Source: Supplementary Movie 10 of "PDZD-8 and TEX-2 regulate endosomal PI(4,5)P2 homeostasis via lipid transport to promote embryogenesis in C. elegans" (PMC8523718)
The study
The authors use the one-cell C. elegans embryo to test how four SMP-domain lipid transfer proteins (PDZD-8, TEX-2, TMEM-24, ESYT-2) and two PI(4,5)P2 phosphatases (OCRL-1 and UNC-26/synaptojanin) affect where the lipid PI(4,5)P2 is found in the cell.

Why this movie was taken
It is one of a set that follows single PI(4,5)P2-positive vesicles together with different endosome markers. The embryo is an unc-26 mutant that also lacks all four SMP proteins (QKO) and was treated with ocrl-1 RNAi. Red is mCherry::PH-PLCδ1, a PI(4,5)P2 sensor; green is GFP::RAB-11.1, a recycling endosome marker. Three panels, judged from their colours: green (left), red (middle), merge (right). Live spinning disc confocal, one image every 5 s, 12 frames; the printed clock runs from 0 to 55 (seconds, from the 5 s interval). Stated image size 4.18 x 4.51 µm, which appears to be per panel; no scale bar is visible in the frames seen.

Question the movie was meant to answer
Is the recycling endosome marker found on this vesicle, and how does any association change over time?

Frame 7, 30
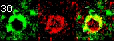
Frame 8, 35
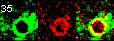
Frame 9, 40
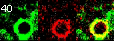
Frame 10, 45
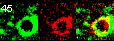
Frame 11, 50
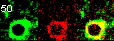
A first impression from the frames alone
The vesicle gains RAB-11.1 midway without a matching gain in PI(4,5)P2 sensor. Seen: the RAB-11.1 rim is thin and patchy at clock 10-25, becomes one-sided at clock 30, and is thick and nearly continuous at clock 35-50. The PH rim shows no parallel rise, and the RAB-11.1-bounded lumen narrows only slightly, so the coat grows mainly outward. Known: RAB-11 marks recycling endosomes, and a Rab can accumulate on a membrane by recruitment. Inference: with PI(4,5)P2 clearance impaired, the vesicle may still mature toward recycling identity, so RAB-11.1 accumulation would not need PI(4,5)P2 loss. Better focus alone should have raised both markers. A coat several tenths of a micrometre thick could instead be a layer of docked small endosomes, and clipped signal limits the measurement.

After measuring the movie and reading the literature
A lipid-rich vesicle brightens in a recycling marker
In one mutant worm embryo, one vesicle rich in the lipid PI(4,5)P2 and already carrying the recycling marker RAB-11.1 became brighter in that marker within about 10 seconds, while its lipid signal in the same image plane stayed the same; the cause is untested.

The cause could not be tested: there is one RAB-11.1 movie, one vesicle, one plane and no photobleaching, and the best test of my preferred cause was mixed.

Embryos that cannot clear PI(4,5)P2 build up large vesicles carrying this lipid, often with an endosome marker. The reader saw one gain the recycling marker RAB-11.1 without gaining the lipid sensor. That is what the pixels show. In 4 of 4 frames at 35-50 s the RAB-11.1 rim (172-194) exceeds all 6 frames at 0-25 s (124-148), while PH stays flat. Just outside the rim, green goes from 114±7 to 158±5 and red from 83 to 84. Even the weakest sectors rise. Background green does not, and a 20% rise of the sensor would have shown. RAB-7 shows no such step; one of two RAB-5 vesicles brightens briefly, but with its PH.

Three points of the reader need correction. Both edges move about 0.1 µm, which a 1.5-2 times brighter thin rim explains. Focus can separate the markers: at 55 s PH falls to 74 and green stays at 169. And the vesicle carries RAB-11.1 from the first frame, so maturation to a new identity is not shown.

I put delivery by neighbouring RAB-11.1 clusters first, at about 40%. More bright mass joins the rim at 35 s, and a brighter rim alone does not create this. But the inner rim was already bright at 30 s with 1 of 12 sectors in contact, the rim at 40 and 45 s is dimmer beside clusters, total bright area is not conserved, and RAB-7 contacts give no lasting gain. Cytosolic recruitment (about 25%) and a RAB-11.1-rich part entering the section (about 25%) stay open. Against the latter, the PH ring keeps its radius and is sharp at 40 s.

The paper reports that 39% of such vesicles carry RAB-11.1 and that it often stays for over 55 s until focus is lost. Co-existence without lipid loss is therefore the authors' result. Supplementary Fig. 8e prints these frames, with a line scan only at 5 s; the increase is not described in what I read. Docking of Rab11 carriers on sorting endosomes is known in worm intestine. What remains new is a measured RAB-11.1 rise with flat PH on one vesicle: modest, and real in the image, with its cause untested.

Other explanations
1. Recruitment from cytosol (the reader's maturation reading), about 25%. For: whole-rim gain, starting before the large contact at 35 s, and away from clusters at 40-45 s; rim widths fit a brighter thin membrane. Against: positive from frame 1, so no identity change is shown; bright clusters are nearby at the time. 
2. Focus change or rotation bringing a RAB-11.1-rich part into the section, about 25%. For: at 55 s PH falls to 74 while green stays at 169, so leaving focus can separate the markers and the reader's argument that focus must raise both fails; total bright area swings between frames. Against: PH ring peak radius 7.0-7.75 px at 35-50 s, 7.0-7.5 before; at 40 s the PH ring is sharp with the darkest lumen (24) while green is bright. Single plane, so not excluded.
3. Gain, scaling or bleaching artefact, about 5%: green background does not rise, red percentiles are stable at 0-50 s.
4. A complete layer of docked small endosomes, about 5%: not required by the widths, but clipped pixels do not exclude it.

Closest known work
PMC8523718 (source, opened): same vesicle and association; the rise is printed as images, not described or measured in what I read.
PMC9359993 (opened in passages), the nearest other paper: Rab11 vesicles dock on SNX1 sorting endosomes by FERARI-dependent kiss-and-run in C. elegans intestine and HeLa cells, residence times in 7 s steps in worms. Same: Rab11 carriers meeting another endosome within seconds. Differs: other tissue, no PI(4,5)P2 readout in the passages read, small carriers on SNX1 networks, no whole-rim rise described there. 
What is left as new: only the measured RAB-11.1 rise with flat PH sensor on 1 vesicle. 
Leads not opened (abstract openings only): PMC5656325 (Drosophila OCRL loss reduces Rab11-dependent recycling), PMC4894640 (PI(4,5)P2-enriched recycling tubules in worm intestine), PMC7948492, PMC8635980, PMC11914609.

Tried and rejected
Global gain change: rejected, background does not rise. 
Mainly outward growth: rejected. 
Focus must raise both markers: rejected by 55 s. 
Red rise hidden by clipping: rejected for 20% or more. 
Joining of clusters as a by-product of a brighter rim: rejected. 
My first argument that joined plus free green mass is conserved: withdrawn, it swings 432, 280, 434 px. 
Local delivery beside clusters: not borne out at 40 and 45 s, so cluster capture was lowered from 55% to 40%. 
A check failed on empty bins; the RAB-5 output cut off in a check was rerun in a check.

